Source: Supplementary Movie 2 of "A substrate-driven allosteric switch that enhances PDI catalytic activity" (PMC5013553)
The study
The authors study small molecules called bepristats that bind PDI, an enzyme that also acts outside cells during blood clotting. Besides test-tube and platelet assays, they injure small arteries in living mice with a laser and film the injury site.

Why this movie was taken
It shows a cremaster muscle arteriole (30–50 µm wide) after infusion of bepristat 1a (15 mg/kg); Supplementary Movie 1 shows thrombus formation after laser injury without mention of the compound. The mice were 8-week-old C57BL/6J males pretreated with a P450 inhibitor. Intravital video microscopy: brightfield in grey, plus platelets labelled with an anti-GPIbβ antibody carrying DyLight 649 (far red; display colour not stated). Single panel. About 30 time points were normally recorded before the laser pulse, then about 170–180 s after it. No clock or scale bar is visible in the first and last frames; frame interval not stated.

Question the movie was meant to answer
After laser injury of an arteriole in a mouse given bepristat 1a, do platelets accumulate at the injury site, and if so where, how much and for how long?

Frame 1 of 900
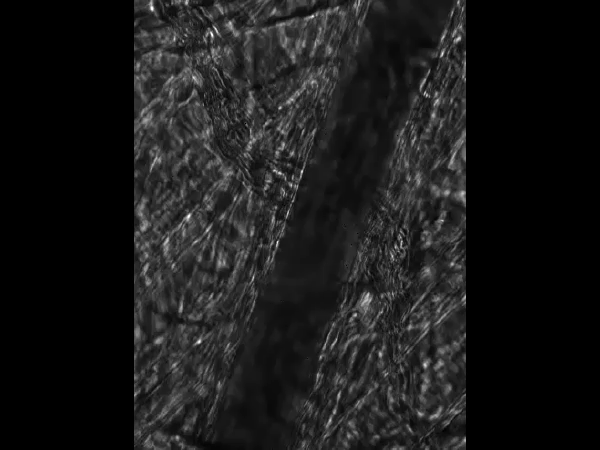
A living arteriole crosses the cremaster muscle, its endothelial lining and smooth-muscle coat forming two sharp, roughly parallel edges around a lumen that red cells probably darken by absorbing light. Individual blood cells cannot be made out, as expected if they move fast relative to the exposure, though a single frame cannot prove flow. The surrounding fibrous texture is muscle and connective tissue; a narrower band that approaches the wall obliquely may be a smaller vessel or a nerve.

In an intact arteriole, endothelium keeps platelets resting by releasing nitric oxide and prostacyclin and by covering the matrix beneath. Laser injury is known from other work to activate endothelium, generate thrombin and recruit platelets through GPIb and integrins such as αIIbβ3. Activated platelets and endothelium also release PDI, which is thought to support integrin activation and fibrin formation by rearranging disulfide bonds. Bepristat 1a, already infused, binds PDI, so the experiment asks whether platelets can still build a thrombus.

The vessel appears to be in its uninjured baseline state: the lumen is open along its visible length, neither wall carries a plug, and no anti-GPIbβ signal stands out. Circulating platelets are presumably present, but none have visibly accumulated.

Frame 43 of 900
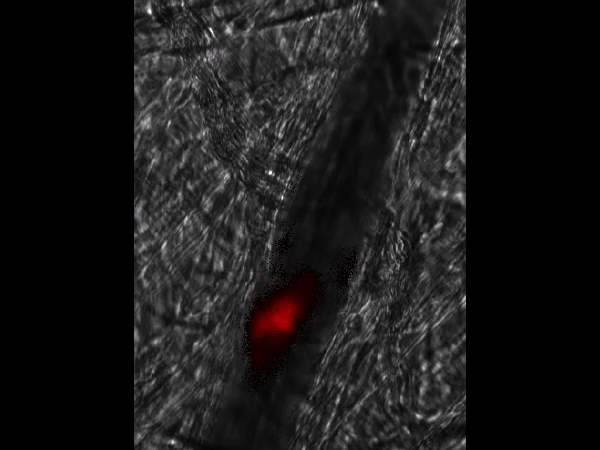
Platelets now accumulate on one wall of the arteriole, so bepristat 1a has not prevented their initial capture. The laser pulse itself is not visible; the whole field shifts and darkens abruptly between frames 17 and 19, probably a pause or refocus around the injury, and a trace of anti-GPIbβ signal lies on that wall by about frame 22. By frame 36 the platelets form a clumped mass, and by frame 43 a brighter, denser one that bulges into the lumen, with open lumen still beside it.

The mass grows where it first attached until about frame 41. Its bright core then moves along the wall by roughly half a vessel width within two frames, leaving little signal behind. Total signal keeps rising through this shift, so the aggregate probably slid as one body, as weakly anchored platelets would under shear, rather than shedding and re-forming; flow direction is not directly shown. The faint signal on the opposite wall may be a few adherent platelets or scattered light.

GPIbβ is present on resting and activated platelets alike, so brightness reports accumulation, not activation. Early capture may need little PDI activity; whether the aggregate can consolidate is still open.

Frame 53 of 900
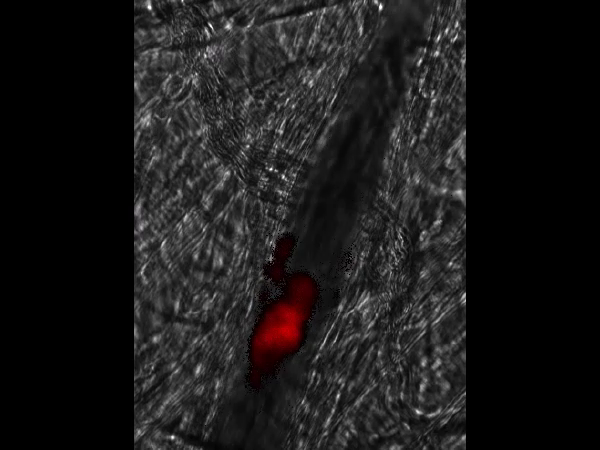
Platelets are attaching at a second spot on the injured wall while the main aggregate holds its place. From frame 45 to 53, faint anti-GPIbβ signal beside the mass gathers into a small two-lobed cluster, probably near the original capture site, which would mean that the damaged endothelium is still adhesive. The large aggregate no longer slides: its core broadens without a clear gain in peak brightness, and the lobe toward the cluster becomes denser, so platelets are joining or packing closer there. Its attachment therefore resists flow for now despite bepristat 1a, though this does not show how much αIIbβ3 activation or fibrin supports it.

The dark blood column also narrows beyond the aggregate, and both wall edges move inward. This may be smooth-muscle constriction, triggered by the injury or by platelet thromboxane and serotonin; a focus shift or less red-cell filling could contribute. Signal on the opposite wall stays faint, so no second thrombus is forming there.

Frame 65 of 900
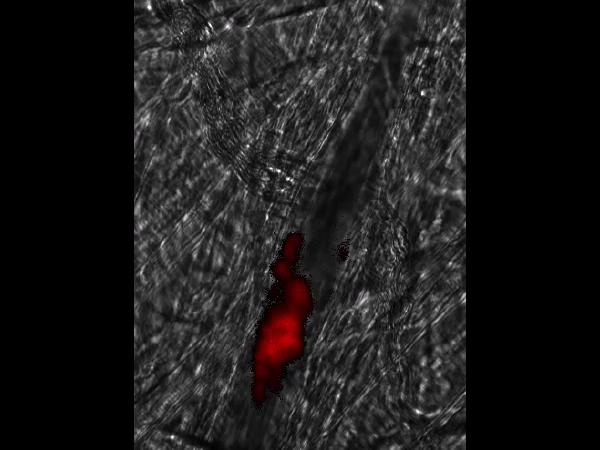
The arteriole is constricting around a thrombus that holds its position and is still gaining platelets. The blood column narrows progressively along the whole stretch beyond the aggregate, to about a third of its starting width at the far end by frame 65. Both wall edges draw inward, and the small two-lobed platelet cluster moves inward with its wall, while the surrounding muscle hardly shifts. That favours smooth-muscle contraction over the focus change considered earlier, although reduced red-cell filling may add to it. What triggers it is not shown here. In the paper's movie of an injury with no compound mentioned, the arteriole narrows soon after the wall is damaged and well before platelets become detectable, so direct laser damage or lost endothelial nitric oxide is likelier than platelet thromboxane or serotonin.

The aggregate's bright core stays anchored without gaining peak signal, but its far end extends into a ragged, dimmer tail and the mass becomes longer and slimmer. Total anti-GPIbβ signal rises by about a fifth between frames 53 and 65, so platelets are probably joining as well as being drawn out by shear and the tightening wall. The two-lobed cluster brightens and comes nearly into contact with the main mass, so the injured wall still retains platelets despite bepristat 1a. Opposite, the faint signal gathers into a small patch, making a few adherent platelets more plausible.

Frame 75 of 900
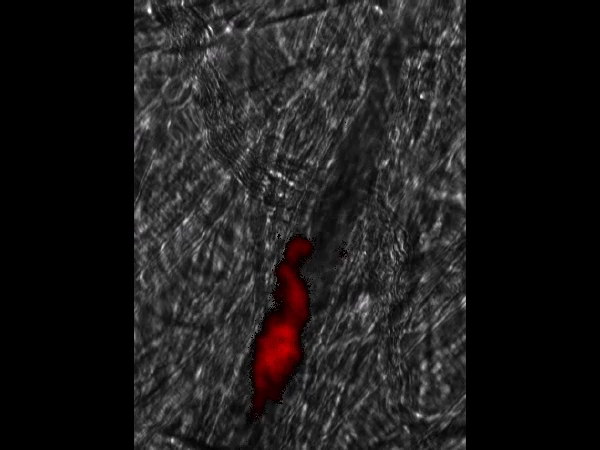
The platelet masses on the injured wall have joined into one elongated thrombus. The inner lobe of the small cluster meets the main aggregate, and by frame 72 anti-GPIbβ signal runs continuously between them. Its outer lobe rounds up and leans into the lumen, probably from local recruitment, with inward wall movement contributing.

The aggregate is less fixed than the last note suggested: its bright core and ragged tail creep a little farther along the wall while the far lobe stays near the injury. Peak signal does not rise, but total signal climbs by about a sixth between frames 65 and 75, so the thrombus is probably recruiting platelets while it stretches and rearranges. Repeated displacement the same way makes flow toward the tail likelier. The bridge holds despite bepristat 1a, but need not reflect strong αIIbβ3 or fibrin support.

Smooth muscle probably keeps contracting, since the blood column slims further. The opposite patch fades and scatters, so platelets there, if any, are not accumulating.

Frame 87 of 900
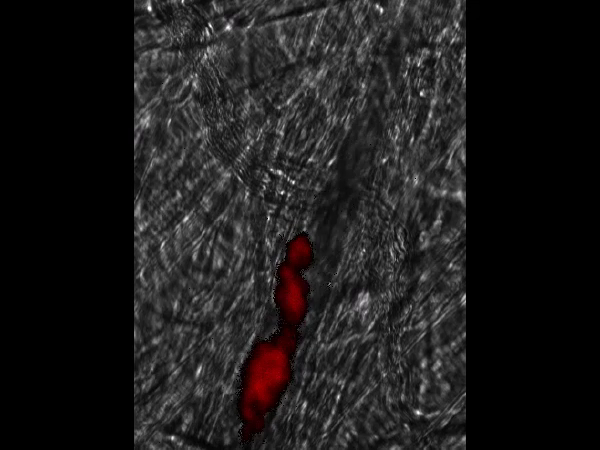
Flow is pulling the thrombus apart along its length. The main platelet aggregate slides farther down the wall, mostly from frame 83 on, while the two lobes near the injury barely move. The junction between them stretches into a thin, dim neck, eroded first on the wall side and still joined toward the lumen. The injury-site platelets are therefore better anchored than the large mass, whose core becomes somewhat dimmer and more even. Total anti-GPIbβ signal stops rising near frame 79 and falls slightly by frame 87, so net recruitment has ended. The bridge that seemed to hold in the last note is failing, which fits weak platelet cohesion under PDI inhibition, though untreated thrombi can also shed pieces.

At frame 83 individual blood cells become visible both beside the thrombus and past its tail, then blur again by frame 85. Flow probably slowed or stalled briefly, perhaps because constriction and thrombus together obstructed the lumen, and its return may have dragged the aggregate onward. The walls themselves hardly move between frames 75 and 87, so smooth muscle is probably near its maximal contraction; the slimmer blood column by frame 87 may instead reflect poorer red-cell filling.

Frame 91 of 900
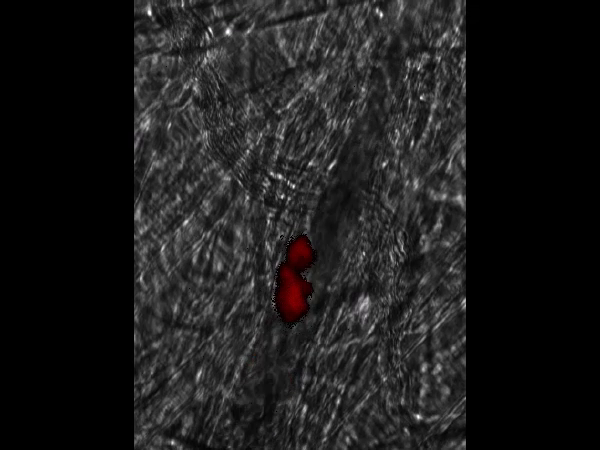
The large platelet aggregate has embolized. Between frames 87 and 88 its whole anti-GPIbβ signal vanishes at once, neck included, and a dark blood column is visible again where it sat. A loss this abrupt and complete fits detachment into the bloodstream rather than gradual platelet shedding, and it strengthens the case that flow runs from the injury toward the former tail. The break came at the thinned neck, where platelet-platelet bonds were probably weakest.

The two lobes at the injury stay in place, so adhesion to the damaged wall outlasts cohesion within the thrombus. By frame 91 a small knob stands out on the lumen side of the larger lobe, through new capture or reshaping once the pull was gone; peak signal does not rise. Weak αIIbβ3 or fibrin support under bepristat 1a could explain the loss, but embolization also occurs in untreated vessels, so this single event cannot establish a drug effect.

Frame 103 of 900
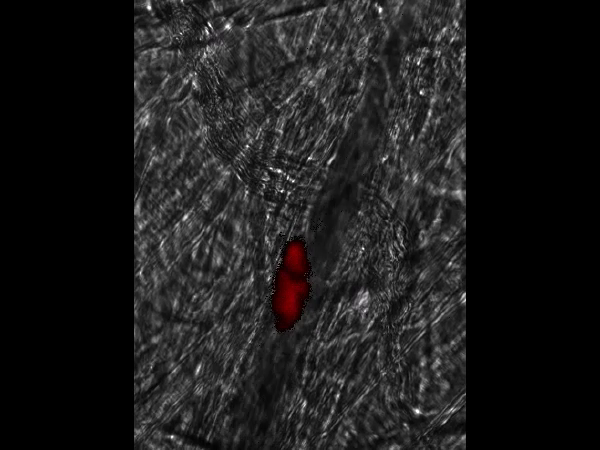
The platelets left at the injury keep hold of the wall and stretch along it instead of rebuilding the mass that was lost. The knob on the larger lobe broadens into its body by about frame 97, and the lobe then lengthens into a tapered end on the side where the embolus left, while the opposite end of the mass stays fixed until frame 101. Total anti-GPIbβ signal and its area each rise by about a tenth after frame 91 with little change in peak, so shear is probably drawing the mass out while a few platelets join; it is not becoming more compact. By frame 103 the other lobe has slimmed and shifted, closing much of the cleft, and the whole mass sits slightly farther along the wall, so its grip may be starting to slip.

Brief, faint speckles in the lumen, clearest at frame 97, may be passing platelets near the detection limit; they do not stay. The blood column beyond the thrombus becomes better defined, consistent with an unobstructed lumen, though vessel dilation is not evident. Platelets thus retain wall adhesion and some cohesion despite bepristat 1a, but regrowth so far is slight.

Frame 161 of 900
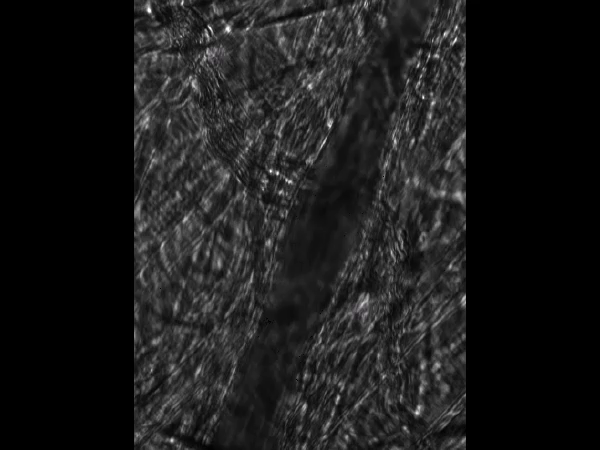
The second platelet mass has embolized, and the arteriole is now relaxing. The mass, still at the injury at frame 103, is caught at frame 105 leaving along the same wall, at least about two vessel widths farther on and partly out of view, and by frame 107 it is gone. It departs past where the first thrombus's tail lay, so flow runs from the injury that way, and the earlier sliding and stretching were downstream. The injury site is left bare, so wall adhesion outlasted the first embolus only briefly. Small faint platelet patches still appear: one moves through the injury region near frames 129–131, and another creeps slowly along the injured wall from about frame 137 to 149. The wall therefore still tethers a few platelets but does not build an aggregate. Weak αIIbβ3 or fibrin support under bepristat 1a fits this, but untreated comparison is still needed.

The arteriole stays narrow when the second mass leaves. Between about frames 122 and 161 the blood column widens steadily and both wall edges move outward while the surrounding muscle stays put, so smooth muscle is probably relaxing. A fading injury stimulus or flow-stimulated endothelial nitric oxide could explain it. A pale band across the lumen at the injury also darkens, consistent with better red-cell filling there.

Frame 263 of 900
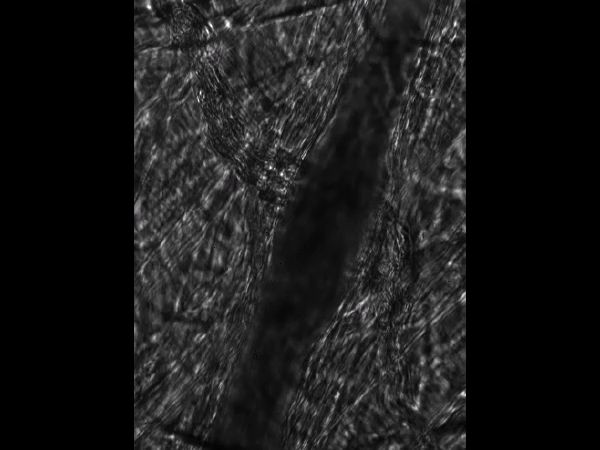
The arteriole keeps relaxing while its injured wall builds no new thrombus. The blood column widens and both wall edges move outward, mostly between frames 161 and 212, with little further change by frame 263, so smooth-muscle tone is probably approaching a new steady level. Near the injury and downstream the lumen comes close to its starting width, but the upstream end stays clearly narrower than before injury. The wall also moves outward where the oblique vessel or nerve meets it, while more distant muscle hardly shifts. Fine texture beside the wall changes too, so a small focus shift may contribute. The lumen darkens, probably because a wider vessel gives light a longer path through red cells, and the pale band near the injury is largely lost. Individual blood cells stay blurred, as expected with brisk flow.

A few faint platelet patches appear downstream of the injury and along the opposite wall around frames 177–191, then disappear, and no anti-GPIbβ aggregate re-forms. Platelets are thus still reaching the wall, but their contacts do not last. The injury may be losing its stimulus as thrombin and other agonists are washed away or inhibited, with endothelial nitric oxide and prostacyclin perhaps recovering. PDI inhibition could also limit re-accumulation, but these frames cannot separate it from ordinary waning of the response.

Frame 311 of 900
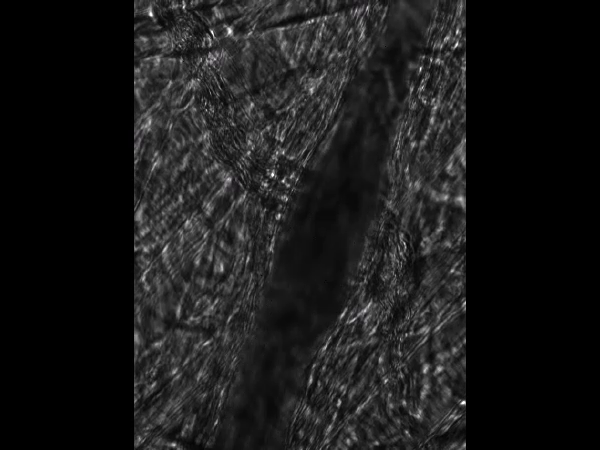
The arteriole has settled into a steady, open state, and its injured wall still retains no detectable platelets. No anti-GPIbβ aggregate appears at the former capture site or on the opposite wall, so neither embolization has been followed by a visible new round of recruitment. Single platelets below the detection limit could still touch the wall and leave.

The blood column keeps nearly the same width, and the two wall edges shift slightly together with the surrounding muscle. This is whole-tissue movement, with some focus change altering texture in the oblique vessel or nerve, rather than further dilation. Smooth-muscle tone has therefore probably reached the plateau that the last note anticipated. Blood cells remain unresolved in the dark lumen, consistent with maintained flow.

The sustained absence fits a wall that has lost its platelet-activating stimulus, or PDI inhibition that prevents stable regrowth; this movie alone cannot decide between them.

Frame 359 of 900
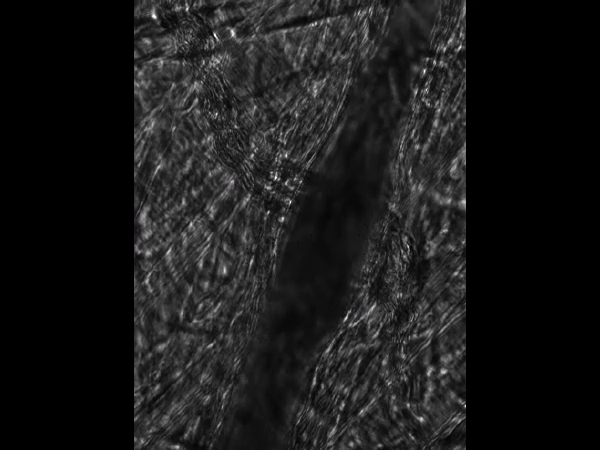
The arteriole holds its relaxed, open state, and no lasting platelet aggregate returns to either wall. A small speckled patch appears against one wall at frame 343 and is gone by frame 351. At most it is a few platelets touching the wall briefly near the detection limit, and it could equally be noise, so it does not count as renewed recruitment.

The blood column keeps its width, and both walls shift together with the surrounding muscle, so the tissue is moving while smooth-muscle tone stays at its plateau. Red cells still fill the lumen and remain blurred, consistent with continued flow.

This longer quiet period makes a delayed second wave of thrombus growth less likely. The wall has probably lost most of its thrombin-driven stimulus, although bepristat 1a could also be keeping brief platelet contacts from becoming stable; the movie still cannot separate these.

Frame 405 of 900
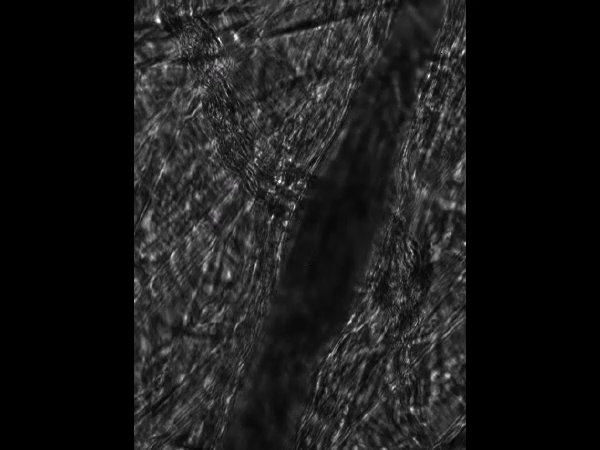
The arteriole stays relaxed and perfused, and its injured wall still holds no detectable platelet aggregate. No anti-GPIbβ signal gathers at the former capture site or on the opposite wall, so the loss of the second platelet mass has not been followed by visible regrowth. The blood column keeps about the same width, and both wall edges drift the same way as the neighbouring muscle and the oblique vessel or nerve. Smooth-muscle tone therefore appears steady while the tissue moves; the somewhat crisper wall lines probably reflect a focus change rather than remodelling. Red cells remain blurred, consistent with continued flow but not a measure of its speed.

Platelets that touch the wall are probably either finding little remaining thrombin or other agonist, or failing to stabilise their contacts while bepristat 1a inhibits PDI. The longer quiet period shows that the absence persists but does not distinguish these explanations.

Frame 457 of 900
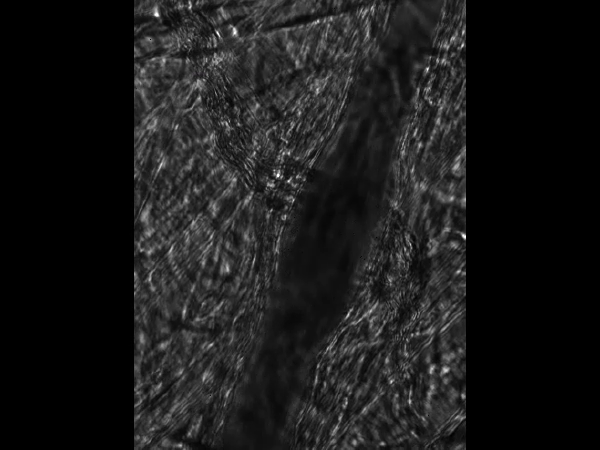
The arteriole remains relaxed and perfused, and its injured wall still retains no detectable platelets. No anti-GPIbβ aggregate forms at the former capture site or on the opposite wall, so the quiet period after the second platelet loss simply lengthens. The blood column keeps nearly the same width, and the wall edges shift slightly with the surrounding muscle, giving no clear sign of renewed constriction. Fine texture in the oblique vessel or nerve softens around frame 414 and then sharpens, which is a focus change rather than remodelling.

Faint streaks along the dark lumen are consistent with red cells still moving too fast to resolve, so platelets are probably still being delivered to the wall. Their failure to accumulate would then reflect poor retention rather than lost supply, either because the injury stimulus has waned or because bepristat 1a keeps contacts unstable.

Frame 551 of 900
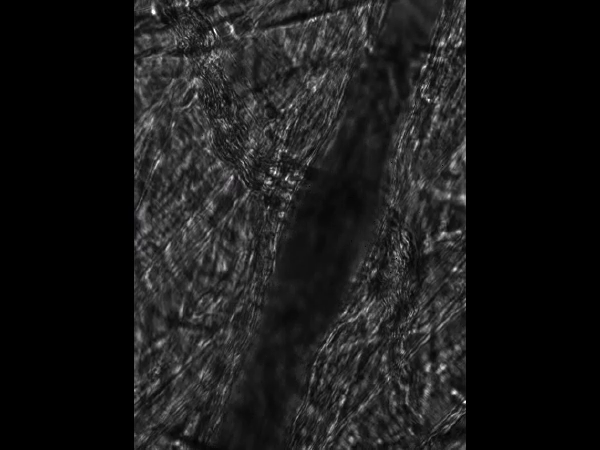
The arteriole stays open and relaxed, and its injured wall still retains no detectable platelets. No anti-GPIbβ aggregate builds at the former capture site or on the opposite wall through frame 551. The blood column keeps about the same width, while both walls move the same way and by the same amount, together with the neighbouring muscle and the oblique vessel or nerve. This is tissue drift with slight refocusing, with no clear sign of renewed constriction.

Red cells still fill the lumen and remain unresolved, consistent with continued flow. Smooth-muscle tone and platelet retention therefore both appear to be at a late steady state. This lengthens the quiet period without showing whether the wall has become non-adhesive or bepristat 1a is preventing stable contacts.

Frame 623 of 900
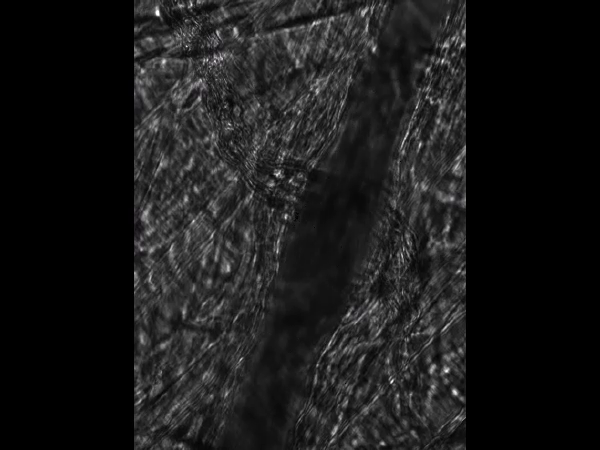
The arteriole stays open and relaxed, and its injured wall still retains no detectable platelets. No anti-GPIbβ aggregate forms at the former capture site or on the opposite wall.

The blood column keeps about the same width, so smooth muscle shows no clear sign of renewed constriction. Mostly after frame 599, both walls, the surrounding muscle and the oblique vessel or nerve shift together while their fine texture changes. This is probably slight muscle movement with refocusing, not remodelling of the wall.

Red cells still fill the lumen without being resolved, consistent with continued flow and platelet delivery. Any platelet contacts with the wall therefore remain too few or too brief to detect. A wall that has lost its agonists and bepristat 1a acting on PDI both remain possible explanations.

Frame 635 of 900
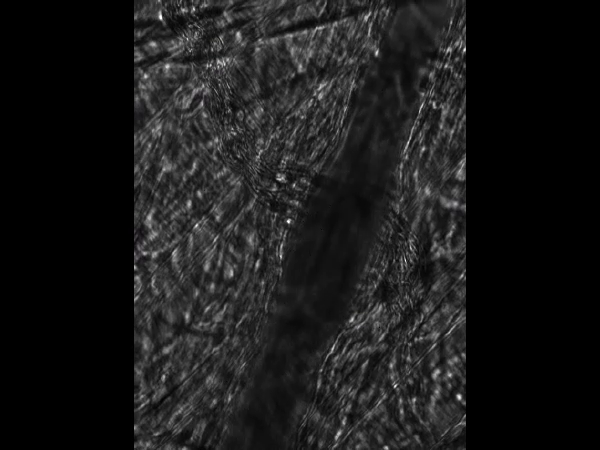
The arteriole remains open and perfused, and its injured wall still retains no detectable platelets: no anti-GPIbβ aggregate appears at the former capture site or on the opposite wall. Both walls, the surrounding muscle and the oblique vessel or nerve shift together by a similar small amount, most clearly toward frame 635, while the blood column keeps its width. The tissue is therefore still moving, probably through slight muscle movement, with no clear sign that arteriolar smooth muscle is contracting or relaxing further.

Faint streaks along the lumen are somewhat easier to see by frame 635, consistent with red cells moving too fast to resolve, although a small focus change could also bring them out. Platelet delivery thus probably continues without stable capture, which leaves both a faded injury stimulus and PDI inhibition by bepristat 1a as possible reasons.

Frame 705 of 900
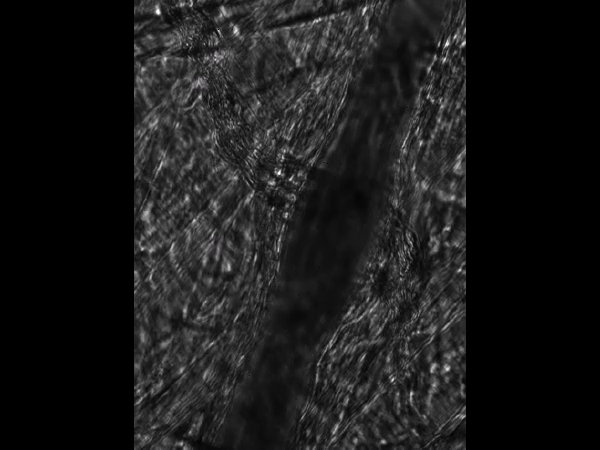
The arteriole remains open and relaxed, and its injured wall still captures no detectable platelets: no anti-GPIbβ aggregate forms at the former capture site or on the opposite wall through frame 705. The blood column keeps about the same width, while both walls, the surrounding muscle and the oblique vessel or nerve shift slightly together. The texture of that oblique structure also changes as the tissue moves through focus, so smooth-muscle tone probably stays at its plateau.

Red cells still fill the lumen unresolved, consistent with continued flow. Stable platelet capture has not recovered, but the movie cannot say whether the wall has lost its stimulus or bepristat 1a is still preventing firm contacts.

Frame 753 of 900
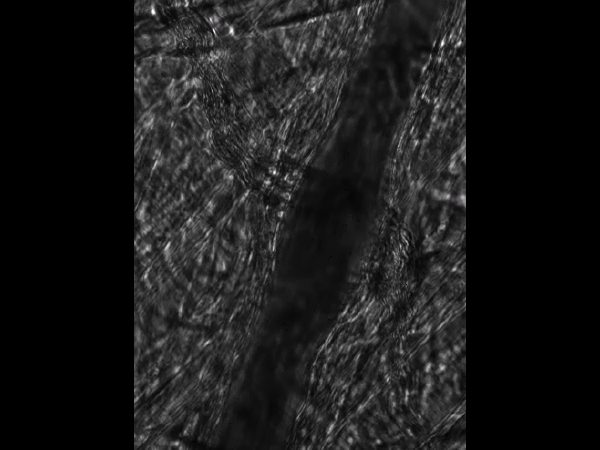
The arteriole stays open and relaxed, and its injured wall still holds no detectable platelets. No anti-GPIbβ aggregate forms at the former capture site or on the opposite wall through frame 753. Both walls, the neighbouring muscle and the oblique vessel or nerve move the same way by a similar small amount, while the blood column keeps about the same width. The muscle is therefore carrying the vessel with it, and the changing texture where the oblique structure meets the wall comes from refocusing rather than renewed constriction or remodelling.

Red cells still fill the lumen without being resolved, consistent with continued flow, so platelets probably keep reaching the wall without attaching firmly. The longer absence makes late regrowth less likely, but it fits both a wall that no longer generates enough agonist and PDI inhibition by bepristat 1a that leaves contacts unstable.

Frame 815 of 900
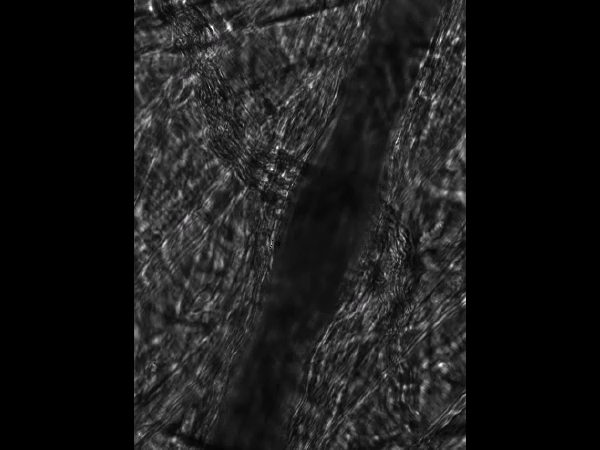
The arteriole stays open and perfused, and its injured wall still builds no detectable platelet aggregate through frame 815. A few fine specks lie against one wall around frames 794 and 815, but they do not gather into an anti-GPIbβ mass. At most they are a few platelets touching briefly near the detection limit, and they could equally be noise, like the patch at frame 343.

The blood column keeps about the same width, while both walls, the muscle and the oblique vessel or nerve shift slightly together and change texture. Slight tissue movement with refocusing explains this better than a change in smooth-muscle tone, and it may also account for a small dark spot that becomes clearer in the muscle beside the oblique structure from frame 784.

Red cells still fill the lumen unresolved, consistent with continued flow, so platelets probably still reach the wall without being retained. Waning agonist and PDI inhibition by bepristat 1a both remain possible.

